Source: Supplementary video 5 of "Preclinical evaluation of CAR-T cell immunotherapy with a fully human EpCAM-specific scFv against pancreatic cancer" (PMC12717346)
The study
The authors make human T cells carrying a chimeric antigen receptor (CAR) against EpCAM, a surface protein of many epithelial tumours, with a CD28 (28 CAR) or 4-1BB (BB CAR) costimulatory domain, and test them on pancreatic cancer cells, spheroids, organoids and mouse xenografts.

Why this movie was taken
It is part of the three-dimensional spheroid assay. One spheroid of EpCAM-positive BxPC-3 cells expressing GFP (green) sits in an ultralow-attachment well with added effector T cells, which carry no stated fluorescent label. Most likely these are BB CAR-T cells at 2 effectors per target in the single-cell-line spheroid; the CAR type, ratio and spheroid type cannot be confirmed from the frames. Single panel, bright field merged with GFP, Incucyte live imaging every 4 h for 3 days; clock printed. Scale bar 600 µm.

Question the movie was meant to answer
What happens to the GFP signal and shape of the spheroid, and to the surrounding cells, over three days of co-culture?

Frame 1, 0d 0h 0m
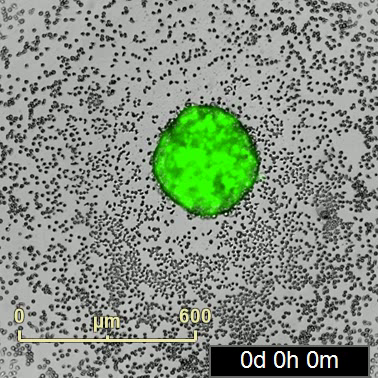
The BxPC-3 tumour cells have packed into a compact spheroid, about 350 to 380 µm across, held together by cell-cell adhesion, and they make GFP that stays inside a cell only while it keeps expressing the protein and its membrane is intact. The small, unlabelled cells scattered singly and in loose patches around it are the added T cells, probably carrying the EpCAM CAR, though nothing in the frames tells whether its costimulatory domain is CD28 or 4-1BB. When such a receptor's scFv binds EpCAM, its signalling domains are known to trigger perforin and granzyme release, cytokine secretion and, over days, proliferation. In a spheroid, T cells must first find the tumour, then kill from the outside in, because tight junctions between cells and dense packing limit entry. The experiment asks whether they can breach and destroy this mass.

At this point the tumour is essentially intact: GFP is strong across nearly the whole spheroid, its edge is smooth and rounded, and dimmer patches inside probably reflect uneven expression or depth rather than death. Most T cells lie apart from the tumour, rounded and not in large clusters, as expected of freshly settled cells. Some already touch its rim, but a single frame cannot separate CAR-driven binding from chance settling, and no killing is evident yet.

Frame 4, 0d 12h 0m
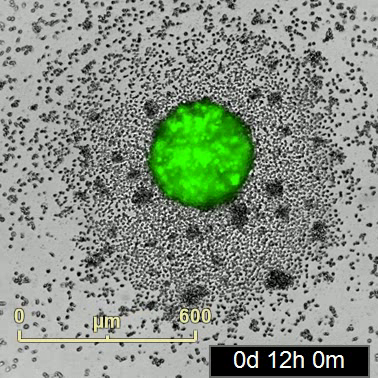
The T cells gather around the tumour and begin to cluster, while the spheroid shows its first, modest loss of GFP. Within four hours they form a dense carpet roughly 1 mm across around it. That is too fast for proliferation, so more cells probably settled and slid down the well's curved floor, which need not involve the CAR or chemotaxis. Over the next eight hours the carpet's margin thins as compact clumps appear and enlarge, some near the rim and others well away from it. Activated T cells are known to clump through LFA-1 binding ICAM-1, so this fits activation, though crowding could contribute.

The tumour keeps its diameter and rounded shape, so its cell-cell adhesion still holds. GFP weakens between 4 and 12 h, notably in the outer zone, and the rim becomes darker and rougher. Early killing of surface cells would look like this, but attached T cells masking the fluorescence, or a focus shift, could contribute.

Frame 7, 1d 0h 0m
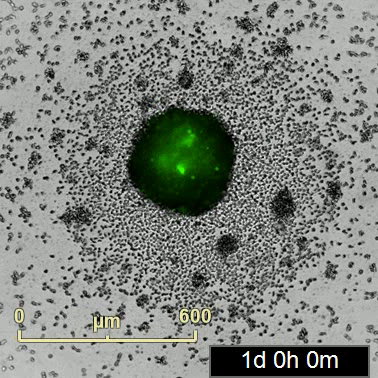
The tumour cells now lose most of their GFP, probably because CAR-T cells are killing them from the rim inward. Signal falls at each 4-h step, and the outer zone goes dark first. By 24 h a dim glow remains toward the middle, with a few bright spots that are probably surviving cells. This steady loss makes a focus shift an unlikely cause of the earlier dimming. Perforin pores and granzyme-driven death would let GFP leak out, although T cells covering the tumour could still mask some light, and the centre also looks brighter because it is thickest.

The spheroid stays about 350 to 360 µm wide, with a rougher, slightly angular outline. Cell death therefore seems to run ahead of disassembly: dying cells probably stay held by residual junctions and packing, perhaps with T cells among them.

The T-cell clumps shift and regroup, with a few large, compact ones by 24 h, consistent with continued activation; proliferation cannot be judged.

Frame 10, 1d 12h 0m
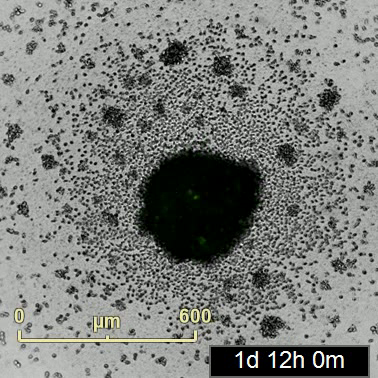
Nearly all of the tumour's remaining GFP cells go dark, so killing has probably reached the interior. The diffuse central glow drops most in the first four hours, leaving separate bright spots. These then fade or vanish until only a few faint ones remain at 36 h. They are probably the last intact cells, or dying ones that have not yet leaked their GFP. T cells coating the mass and dense dead material could hide some survivors, so dark does not prove every tumour cell is dead.

The mass has not shrunk: it widens from about 365 to 415 µm, with a fuzzier, angular outline. A large T-cell clump beside the rim at 32 h is no longer there at 36 h, and a shoulder has appeared on that side, so the clump probably merged with the spheroid. Added T cells, perhaps with loosening of dying tissue, explain the growth better than tumour proliferation, given the lost GFP. Elsewhere T-cell clumps persist and regroup, consistent with continued activation.

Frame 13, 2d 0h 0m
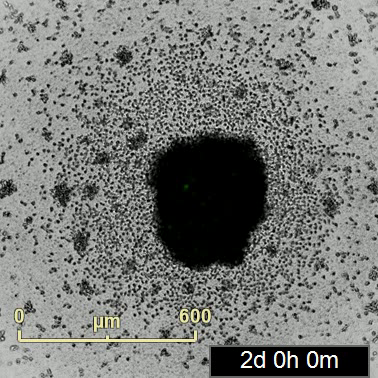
The last GFP-bright tumour cells are nearly gone, while the mass holding them keeps growing, probably by taking in T cells. A few faint spots persist through 44 h, but by 48 h one is clear and the rest barely detectable. This slow tail contrasts with the earlier rapid loss. The final cells may be shielded deep in the mass or may be dying without having leaked their GFP, and the thickened, opaque mass could hide others.

Most of the enlargement comes in the first four hours, when the mass lengthens to roughly 460 µm, gains lobes on one side and covers about 13% more area. Several large T-cell clumps nearby disappear over the same step, and the area lost from clumps is about as large as the area the mass gains, so some probably fused with it, though others may have dispersed. Growth then almost stops. Another clump lies close to the rim at 44 h and is absent there at 48 h, as the outline becomes squarer, but the mass is scarcely larger, so this one may have broken up or been compacted on joining. Chance collisions could bring clumps in without chemotaxis. The tissue has still not fallen apart: adhesive T cells may now help bind the dying tumour together.

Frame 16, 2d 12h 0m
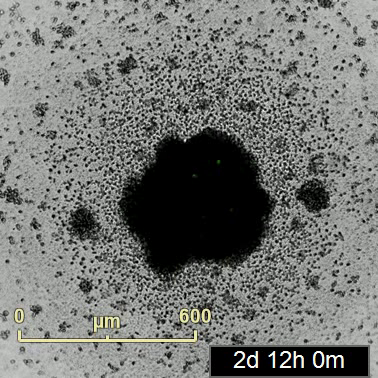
The T cells probably continue to join the dead or dying tumour, so the mass grows although almost no GFP-positive cells remain. It goes from about 390 by 460 µm to roughly 520 by 500 µm. Its projected area rises at every step, by about a quarter in all, while its width jumps most in the last four hours. Its outline is lobed at 52 h, more compact at 56 h and lobed again at 60 h, as if clumps fuse and are then pulled in by adhesion, though rotation of the mass could also change its profile. A small clump just beyond the rim at 56 h is no longer distinct there at 60 h, and lobes have formed along that half of the mass, so it may have merged, though clumps cannot be followed with certainty across four hours.

The largest neighbours have not joined: a clump on each flank reaches about 100 to 120 µm across by 60 h, one of them in much the same place beside the mass as a clump at 56 h, while the carpet stays dense. T-cell expansion would explain this, but so would aggregation and arrivals from outside the view.

The few GFP spots shift and vary without a clear decline, suggesting rare survivors or dying cells still holding GFP, turning in and out of view. No tumour regrowth is evident.

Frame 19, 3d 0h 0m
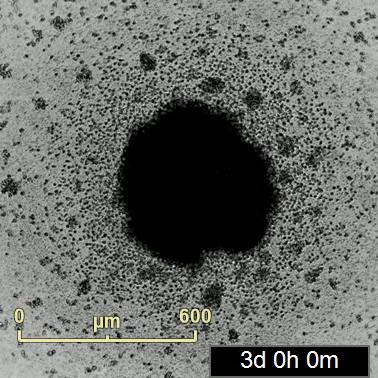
The last visible GFP-positive tumour cells drop out of view, and the mass around them grows further, probably through T-cell clumps fusing with it. One clear GFP spot remains at 64 h and two faint ones at 68 h, with no distinct spot at 72 h. The final cells may have died and leaked their GFP, but earlier spots came and went, so one dark frame in so opaque a mass does not prove eradication.

By 64 h the mass has drawn in its lobes to a more compact outline of roughly 500 by 480 µm, without losing projected area, and by 72 h it reaches about 535 by 560 µm. The large clump on one side disappears as the outline evens out and the mass shifts toward that side, which fits docking. The opposite clump is gone by 68 h, when small lobes sit on that side, and by 72 h that edge is smooth, while a notch between two lobes has appeared elsewhere on the rim. This supports docking followed by adhesive rounding-up, although the mass may also rotate.

Smaller clumps and a dense carpet persist, so T cells remain abundant. After three days, the tumour's GFP is lost but its remains stay bound in a larger aggregate, making size a poor measure of killing.

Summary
BxPC-3 cells start as a cohesive, strongly GFP-positive spheroid about 350 to 380 µm across, with T cells scattered around it. By 4 h the T cells form a dense carpet at the tumour, probably helped by settling, and by 12 h they clump as activated T cells often do. CARs that bind EpCAM are known to trigger perforin and granzyme killing, and dying cells then leak GFP. The tumour's GFP weakens from 4 to 12 h, notably in its outer zone. It falls to half by about 17 h near the rim and about 23 h at the centre, consistent with killing from the rim inward, though the thicker, partly saturated centre exaggerates the lag. By 24 h only a dim central glow and a few bright spots remain, by 36 h only faint spots, and by 72 h none is distinct. The tissue does not visibly fall apart. The opaque mass becomes angular and lobed from about 36 h and reaches roughly 535 by 560 µm, probably because T-cell clumps fuse with its dead or dying cells. Growth and GFP loss are therefore separate processes.

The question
The movie answers the descriptive question clearly. The spheroid loses most GFP between 4 and 24 h, nearly all by 36 h, and its last distinct spots by 72 h (0, 24, 36 and 72 h frames). It changes from round and smooth to angular, lobed and larger (36, 60 and 72 h). The surrounding T cells gather, form clumps and remain abundant, while some clumps near the rim disappear as lobes appear. The movie only partly answers whether CAR-T cells killed the tumour: death is the likeliest cause of GFP loss, but opaque T-cell layers could hide survivors. In two companion movies, presumably the control-T-cell wells, a similar carpet settles but the spheroid stays round and keeps its GFP for three days. A T-cell carpet, bleaching or time in culture alone therefore does not darken the tumour, which supports CAR-dependent killing. Without a death marker, complete eradication is not shown, and the CAR type in this well stays unknown.

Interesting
First, the mass enlarges as GFP disappears, mainly after 24 h, to more than twice its projected area. T-cell clumps probably dock and fuse with it (fairly confident), although swelling of loosening tissue could contribute; the presumed control spheroids grow much less, and with GFP kept. Labelled T cells and optical sections would show how much of the mass is T cells and whether they infiltrate or only coat it.

Second, T-cell clumps form well away from the rim by 12 h. In one presumed control well almost no compact clumps have formed by then, with some appearing later, so crowding alone is a less likely cause. Cells activated at the tumour may leave and cluster, or cytokines or shed antigen may drive it (low confidence). Antigen-activated mouse CD8 T cells cluster through LFA-1 and ICAM-1 [PMC6143661], so LFA-1 blockade, an activation reporter, and CAR-T wells without tumour would separate these.

Third, a few GFP spots outlast the rapid loss by more than a day, being visible until 68 h. They could be shielded cells, EpCAM-low survivors or dying cells still holding GFP (uncertain). Dissociating the mass at 48 to 72 h, then staining for viability and EpCAM and culturing for regrowth, would test this.

